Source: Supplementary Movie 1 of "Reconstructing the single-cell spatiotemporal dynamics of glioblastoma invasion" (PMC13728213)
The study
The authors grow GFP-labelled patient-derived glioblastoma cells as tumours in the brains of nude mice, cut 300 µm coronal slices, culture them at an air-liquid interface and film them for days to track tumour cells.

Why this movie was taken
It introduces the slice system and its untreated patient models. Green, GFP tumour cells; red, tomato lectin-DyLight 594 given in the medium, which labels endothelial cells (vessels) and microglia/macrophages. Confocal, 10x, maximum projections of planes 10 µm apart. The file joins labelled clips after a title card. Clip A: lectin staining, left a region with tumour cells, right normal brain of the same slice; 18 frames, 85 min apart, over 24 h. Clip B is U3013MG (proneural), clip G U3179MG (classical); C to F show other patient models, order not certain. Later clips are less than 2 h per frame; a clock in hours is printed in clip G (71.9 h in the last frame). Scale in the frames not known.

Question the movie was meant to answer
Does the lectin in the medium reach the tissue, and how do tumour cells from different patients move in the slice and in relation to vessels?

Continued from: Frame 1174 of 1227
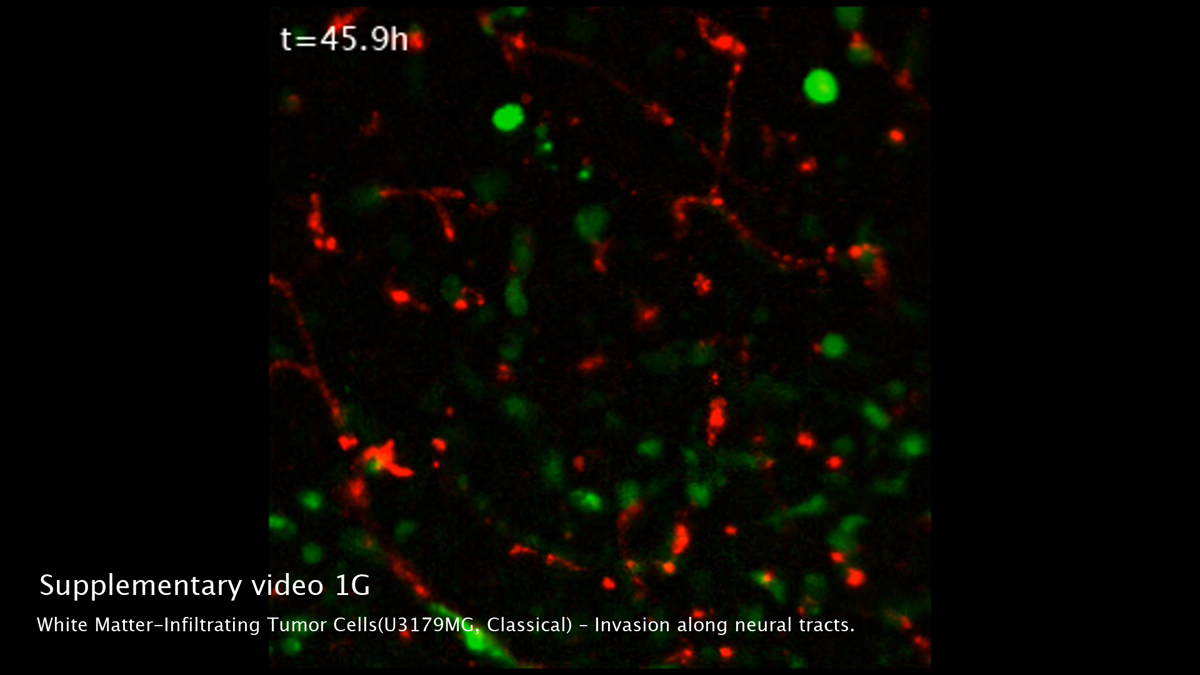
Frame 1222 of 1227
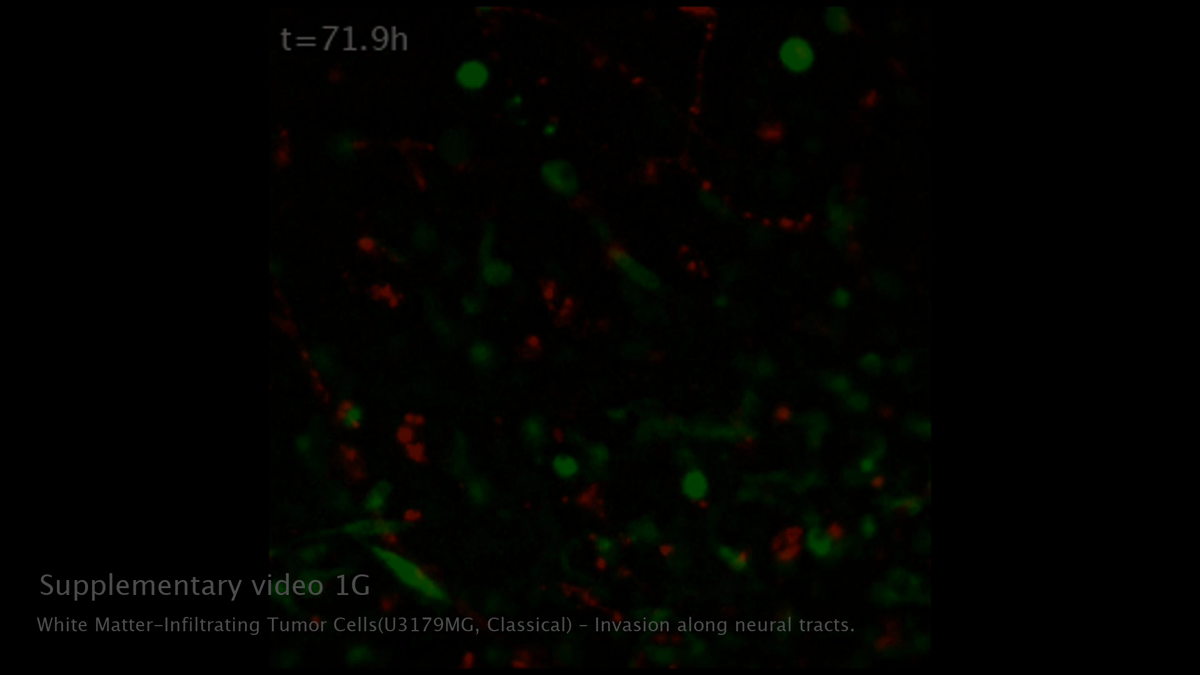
The U3179MG cells keep switching between compact and stretched forms, largely away from labelled vessels, until 71.9 h. In the crowded lower region, stretched cells form short chains; one is elongated at 59.7–64.3 h and is a bright, round cell by 67.3 h, either pausing or preparing to divide. In the central tissue, a round cell grows a tapered end at 53.6 h, crosses the gap while still compact, and is a spindle by 71.9 h, drawn out toward the cell above. Compact cells therefore travel too, so roundness is not simply rest. From 67.3 to 71.9 h another long cell apparently sweeps from the crowded region to the left-hand vessel. These differing axes could follow crossing fibres, but unlabelled axons leave the titled tract route unproven.

On the left-hand vessel, the large spindle keeps its alignment as lectin fades beneath it, probably gripping remaining matrix. Two bright cells stay round and in place throughout, so motility is unequal. GFP looks stronger from 49.0 h in cells and background alike, so this is a display change.

Lectin-positive clumps become granular; one touches a GFP body from 49.0 h and cups it from about 58 h, possibly engulfment. Lectin thus reaches host tissue, but increasingly reports decline and uptake as well as vessel layout. The last dimming is a fade-out.

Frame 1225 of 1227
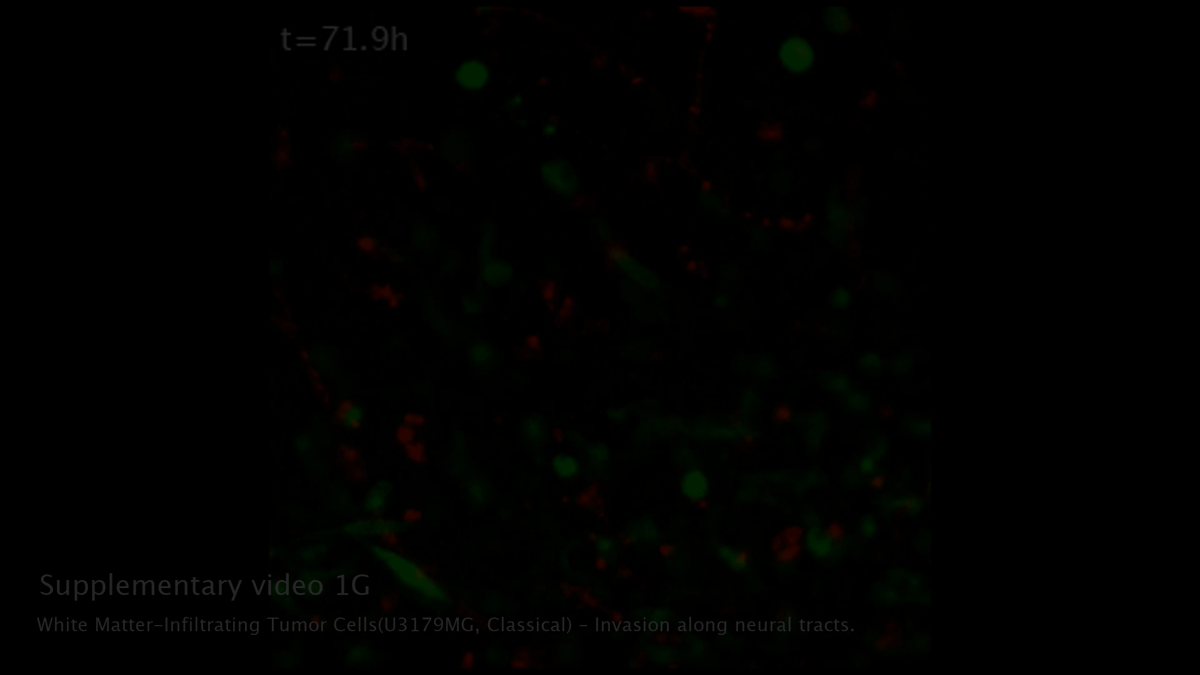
The U3179MG cells and their host tissue do not change over this interval: the clock stays at 71.9 h and every cell keeps its shape and place while the picture fades, so the dimming says nothing about GFP loss or cell death.

The final state leaves motility mixed, with the large spindle still stretched beside the left-hand vessel's faint lower course, other elongated cells lying in tissue without a labelled vessel, and several bright cells round. Across the clips, lectin does reach the tissue and bind vessels. Tumour cells from most patients use those walls repeatedly and in both directions, whereas U3054MG and U3179MG also spread where no vessel is labelled. Adhesion to basement membrane and squeezing through neuropil or along fibres would probably explain these two modes, but neither mechanism is tested here. With one field per model, differences in local anatomy could account for some of the contrast between patients.

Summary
The living slice gives human glioblastoma cells a mouse brain scaffold without blood flow. In clip A, lectin from the medium labels few structures at 1.4 h, outlines normal capillaries from 2.8–4.3 h and slows by about 14 h. Tumour regions label later and more patchily, among rounded lectin-positive bodies that are probably microglia/macrophages. U3013MG cells line more vessels between 30 and 115.5 h. U3028MG cells move both ways, one turning back at a fork (44.6–50.3 h) and one crossing between vessels in about three hours. U3220MG cells travel up and down the trunk, form bulky groups by 80.3 h and bridge two branches from 92.7 h. U3054MG cells, sparse to about 60 h, crowd the field by 95–110.6 h, on and off labelled vessels. U3180MG cells spread over many walls and fill the loop's lower arm between 62.9 and 79.9 h. U3179MG cells stay mostly rounded and off labelled vessels to 71.9 h, some moving while compact. Meanwhile, host vessels often fade, bead or detach. Basement-membrane adhesion and actomyosin-driven squeezing probably drive movement, but neither was tested.

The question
The movie answers clearly that lectin reaches the tissue: frames 106 to 211 show unlabelled vessels becoming a stable labelled network, although tumour regions label less completely and are still brightening at the end.

It answers the movement question partly. GFP lies at labelled vessels more than chance for U3013MG (39–83% of its area against about 25%), U3028MG (28–59% against about 15%), U3220MG (33–62% against about 24%) and U3180MG (37–57% against about 20%), but near chance for late U3054MG (11–14% against 12%) and at or below it for U3179MG (0–12% against about 10%). Grouped U3220MG cells fit collective migration but do not prove coordination. The white-matter route is unproven because axons are unlabelled. Projections cannot prove contact, GFP display steps within clips limit brightness comparisons, and one field per model cannot separate patient differences from local anatomy.

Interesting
Tumour cells keep a vessel-shaped layout after lectin is lost: U3180MG cells hold a Y shape at 66.3 h, and a U3179MG spindle stays aligned at 71.9 h. They may grip leftover basement membrane. I am moderately sure of the pattern, less of the cause. Laminin, collagen IV and CD31 staining of the filmed field, plus integrin blockade, would test it.

Rounding can be long, reversible and compatible with movement. A U3013MG cell stays round to 66.0 h and is drawn out along its capillary by 82.5 h; a U3179MG cell crosses tissue while compact. Confidence is fairly high for the shapes, low for the state; frequent 3D imaging with cell-cycle and viability reporters would help.

Host vessels give way suddenly: one in the U3220MG clip swings and parts by 6.2 h, and one in the U3180MG clip collapses between 71.4 and 73.1 h, suggesting recoil under tension. In U3054MG, lectin-positive bodies gather on the long vessel before it breaks. In healthy slices of the same study, labelled vessels persist to 142 h, so time in culture alone is a weaker cause. Laser-cutting vessels in tumour-free and tumour slices, and depleting microglia, would compare tension, anchorage and phagocytes.

